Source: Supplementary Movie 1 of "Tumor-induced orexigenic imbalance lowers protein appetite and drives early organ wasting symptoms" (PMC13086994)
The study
The authors switch on an active Yorkie oncogene in adult gut progenitor cells and ask how tumour-derived circulating factors affect feeding and the brain neurons that make NPF, a hunger-related neuropeptide.

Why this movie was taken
It is the control in an ex vivo test of hemolymph (fly blood). A brain dissected from a male fly expressing the calcium sensor GCaMP7b in NPF neurons (brighter when calcium rises) sits in HL3 buffer. A dorsal median NPF-P1 neuron, located by its mCherry reporter, is imaged live with a 40x objective. After more than 10 frames, hemolymph from tumour-free control males (elavGal80;esgTS>+) is added to the bath; the exact frame is not marked. Single panel; intensity is colour-coded, apparently from blue (low) through magenta to red (higher), but no colour key is shown. Each frame is a maximum projection of 5 planes 2 µm apart, about 5 s per frame, 90 frames. No clock or scale bar is printed.

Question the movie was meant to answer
Does the calcium signal of an NPF-P1 neuron change when control hemolymph is added, and if so, how and when?

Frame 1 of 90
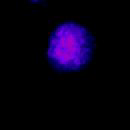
The one bright cell in view is the soma of an NPF-P1 neuron, one of the large peptide-secreting cells of the dorsal median fly brain. In other work, NPF, a relative of mammalian NPY, promotes feeding and food seeking, particularly in hungry flies, and P1 neurons are more active in hungry and thirsty flies (PMC8139827). When such a neuron fires, voltage-gated channels admit calcium, which helps trigger release of peptide from dense-core vesicles; pumps and exchangers then clear the calcium. GCaMP7b in the soma therefore reports activity indirectly: it shows neither single spikes nor NPF release.

Removed from the body, the brain no longer receives gut or blood signals, though its local circuits may remain active. Adding hemolymph restores circulating sugars, hormones and peptides, so this control tests whether normal, tumour-free blood, or simply the act of adding it, shifts the neuron's calcium.

The neuron is now in HL3, before any addition. Its GCaMP7b signal is low to intermediate, strongest in the soma's interior and weaker toward its rim, which suggests a resting level; GCaMP7b is visible even at low calcium. The rim's dimness probably reflects the rounded cell and blur rather than a calcium gradient. A faint signal beyond the soma may come from another NPF cell or a neurite. One frame cannot show whether this baseline is stable.

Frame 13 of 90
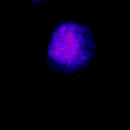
The NPF-P1 neuron holds its calcium near a steady resting level for this first minute or so, which answers the question left open by the first frame. Its GCaMP7b signal stays low to intermediate across the soma. The strongest patch in the interior brightens slightly around frame 5 and then settles back, a change no larger than the flicker between frames, so I would not call it a calcium transient.

Calcium entry and removal are probably close to balanced, with no sustained burst of firing. That does not mean the neuron is silent: at about 5 s per frame, isolated spikes or brief transients could pass unseen, and the soma may not report events in its terminals.

At least the first ten frames are in HL3 alone, so they provide the neuron's own baseline. Hemolymph may have arrived by frame 13, but no response marks its arrival.

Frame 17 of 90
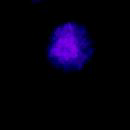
The NPF-P1 neuron's GCaMP7b signal falls clearly over these 20 seconds, the first real change in the recording. The displayed signal drops in steps from frame 14 and is about a fifth below baseline by frame 17, roughly ten times the scatter of the first minute. The strongest patch blends into the rest of the soma because interior and rim dim together, and the faint signal beyond the soma is weaker too.

A loss shared by the whole cell suits a real fall in calcium: less excitatory drive or tonic firing would let extrusion and uptake into stores outpace entry. It comes just after the stated minimum of ten frames, when hemolymph could first be arriving, and the companion recordings also fall around these frames, sharply in two and gradually in others, whichever hemolymph is used. The addition is therefore a likely trigger, probably through something common to all of them, although the exact frame is unmarked.

That common factor could be normal blood constituents or the disturbance itself. The soma barely moves sideways and keeps its size, but a small shift in depth is not excluded. Calcium sensors also respond to pH (PMC8660884), so a change in bath chemistry could dim GCaMP7b without any change in firing. Bleaching should not act in such a step.

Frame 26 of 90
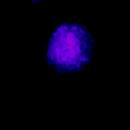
The NPF-P1 neuron reaches its lowest GCaMP7b signal and then begins a slow, incomplete recovery. The displayed signal bottoms at frames 18 and 19, almost a quarter below the first-minute baseline, stays low through about frame 21, then climbs steadily. By frame 26 the soma has regained about half of what it lost and is still roughly a tenth below baseline. Interior and rim recover together.

The neuron fell within about 30 seconds but needs longer to come back, so this is neither flicker nor a brief dropout. If calcium fell, returning excitatory drive or easing inhibition is probably restoring entry; fading of a bath disturbance, mixing of the added fluid or a slow return of focus could give the same shape. The recovery argues against bleaching or lasting damage.

Hemolymph is probably in the bath by now. With no mCherry reference or buffer-only addition shown, the dip could be a brief response to normal blood or to the act of adding it. Nothing suggests activation at this stage.

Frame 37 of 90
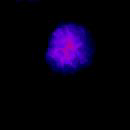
The NPF-P1 neuron completes its recovery, and its GCaMP7b signal ends slightly above where the recording began. The displayed signal climbs almost without a break, regains the first-minute baseline at about frame 31, some two and a half minutes in, and is about 3% above it at frame 37. The strongest interior patch reappears on the way, at frame 28, and grows, but rim and interior gain in similar proportion, so the change belongs to the whole cell.

A rise over a minute fits calcium entry slowly gaining on removal, through renewed tonic firing or excitatory input, better than a sharp burst. At the baseline crossing it would read simply as the end of the dip; a further climb would make it a rebound. Blood sugars, ions or hormones might support it, and so might the neuron's own response to a spell of reduced activity. The soma has shifted slightly in the field since the dip, so a slow focus change may contribute, and no mCherry reference is shown to rule that out.

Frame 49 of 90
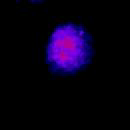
The NPF-P1 neuron keeps climbing, so its recovery has become an overshoot. The displayed GCaMP7b signal rises from about 3% above the first-minute baseline at frame 37 to about 13% above it at frame 49, with small ups and downs. The strongest areas at frames 47 and 49 change shape and place, so I would not read them as separate calcium hotspots; the gain is shared across the soma.

A climb this slow, without a burst, suggests that calcium entry now slightly exceeds removal, probably through more tonic firing or input, or slower clearance. A rebound after reduced activity is one possibility, and stimulation by normal blood factors is another. The continued rise weakens the reading that the cell was merely returning to rest after a disturbance, and bleaching would act in the opposite direction. The soma is still drifting slightly, so a focus contribution remains possible, though a simple sideways shift does not explain a gain on both flanks.

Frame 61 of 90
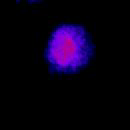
The NPF-P1 neuron's rise slows and levels off, leaving its GCaMP7b signal nearly a fifth above the first-minute baseline. Most of the remaining gain comes by about frame 54, from roughly 13% to 18% above baseline; after that the whole-soma signal only flickers. The brightest interior patch peaks briefly around frame 53 and is a little more extensive by frame 61, but I see no separate transient.

The neuron therefore seems to settle at a new balance of calcium entry and removal, without the sudden cell-wide surge expected from a strong burst. About five minutes into the movie, hemolymph is probably present. In flies, glia form a blood-brain barrier, and at least one circulating lipoprotein reaches specific neurons by transport across it (PMC4210815). Blood factors could thus act slowly, unless dissection has breached the barrier, which might suit the gradual rise better than the quick dip. A rebound within the neuron's own circuit or slow focus drift could also produce it.

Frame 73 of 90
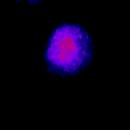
The NPF-P1 neuron holds its raised calcium level for another minute, and the slow climb seems to have levelled off. The strongest GCaMP7b patch in the soma's interior varies a little in intensity, while the cell as a whole stays close to its frame 61 level, a little under a fifth above the first-minute baseline.

The local change probably says little about firing. Free calcium and the sensor should mix across a soma this small within a few seconds, so a true rise in activity would be expected to lift most of the cell together, as the earlier climb did. The patch instead shifts and changes shape between frames, as noise, compression or slight focus changes would make it do.

At about six minutes, calcium entry and removal again look balanced, now at a higher set level than before the dip. With hemolymph probably in the bath, the neuron is not being silenced, and nothing indicates a burst. What sustains the raised level remains unresolved.

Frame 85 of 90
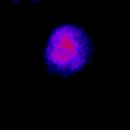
The NPF-P1 neuron keeps its calcium on the raised plateau as the recording nears seven minutes, with no burst and no fall. The displayed GCaMP7b signal is about a fifth above the first-minute baseline, only 2 or 3% higher than a minute earlier. The strongest interior patch is a touch more intense at frames 81 to 85 than at frame 73 but changes shape from frame to frame. Any remaining creep is close to the flicker.

This steadiness also says something about the cell's health. A neuron damaged by dissection or failing in the bath would probably lose control of calcium and brighten progressively throughout; this one rose slowly, stopped, and still seems to balance entry against removal.

Control hemolymph is very likely present by now, and its continued presence does not keep the neuron below baseline. The early dip was therefore temporary, whatever caused it. Since no strong stimulus is shown, the movie alone cannot say how large a response this neuron could make.

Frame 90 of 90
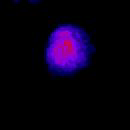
The NPF-P1 neuron ends the recording, nearly seven and a half minutes in, still on its raised calcium plateau, with no burst or collapse. The strongest GCaMP7b patch in the soma's interior fades at frame 88 and is back by frames 89 and 90, slightly more intense than at frame 85. The whole soma gains only about 3% over those frames, so this is flicker rather than a late transient.

Over the whole movie the neuron's displayed signal falls by almost a quarter between frames 13 and 19, regains its baseline at about frame 31, overshoots, and settles about a fifth above baseline from roughly frame 54 onward. That is a cell-wide dip and rebound. It fits a temporary loss of tonic drive followed by a slow gain, although focus, fluid mixing or pH could shape part of it.

A dip also occurs in the companion recordings around the same frames, so it is probably tied to adding fluid or to something common to all the hemolymphs. The other tumour-free control also dips and then overshoots; with tumour hemolymph the neuron falls further and stays below its baseline. This control's reference is therefore a transient fall that recovers, and a tumour-specific effect should be sought in whether recovery fails.

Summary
NPF-P1 neurons are peptide-secreting cells; in other work, NPF promotes feeding, and P1 neurons are more active in hungry flies (PMC8139827). Firing admits calcium, which helps trigger peptide release, and pumps and exchangers then remove it. GCaMP7b in the soma reports that balance, not single spikes or NPF release. In the isolated brain, control hemolymph could act on the neuron directly, or through glia and local circuits.

The neuron holds a nearly steady signal for the first minute. Its displayed signal then falls by almost a quarter between frames 13 and 19 (about 1 min to 1 min 30 s), across the whole soma. It recovers slowly, regains baseline at about frame 31 (2 min 30 s), overshoots, and levels off near frame 54 (about 4 min 25 s). It stays about a fifth above baseline to frame 90 (about 7 min 25 s). Calcium entry has probably dropped below removal, then gained on it, then settled at a new balance. No burst or late collapse appears.

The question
Yes, the signal changes around the likely time of addition, but the cause is only partly answered. The NPF-P1 neuron dips for about a minute and a half, from frame 14 to about frame 30, then rebounds above its starting level. The fall is about ten times the baseline scatter and involves rim and interior alike, so it is not flicker. It starts soon after the ten-frame minimum, and companion recordings dip around the same frames with every hemolymph tested, sharply or gradually. The trigger is therefore probably the addition itself or something all hemolymphs contain, rather than anything special to this one. Control hemolymph does not keep the neuron suppressed: both tumour-free controls recover and overshoot, whereas the neuron given tumour hemolymph falls further and stays low. Each condition is one cell here. The sizes come from a colour-coded display, so they are approximate. Raw intensities, the addition frame, the mCherry signal, a buffer-only addition and more brains would separate a blood effect from focus, mixing or pH.

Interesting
First, the dip and the overshoot may have different causes. The dip, lasting seconds to a minute and shared across hemolymphs, could be a disturbance or a fast common blood factor; the slower rise could be a rebound or a nutrient or hormone effect. Confidence is moderate that they are separable, because in the other recordings the dip occurs with or without a later rise. Buffer-only and heat-treated hemolymph, each with mCherry ratios, would test it.

Second, the faint signal beyond the soma weakens around the dip and strengthens again later, with a second spot visible by frame 35. If these are neighbouring NPF cells or neurites, a shared input might be acting on both. Confidence is low: the signal was already weakening before frame 13, and slow drift of the field brings more of it into view. A wider, motion-corrected field would help.

Third, one flank of the soma stays dimmer than the interior from frame 1 to frame 90, though it dips and rebounds with the rest. I am fairly sure of this asymmetry, but not its cause. It could be the nucleus, if the sensor is largely excluded from it, or simply a thinner or deeper part of the cell. A nuclear marker and the unprojected planes would distinguish these.

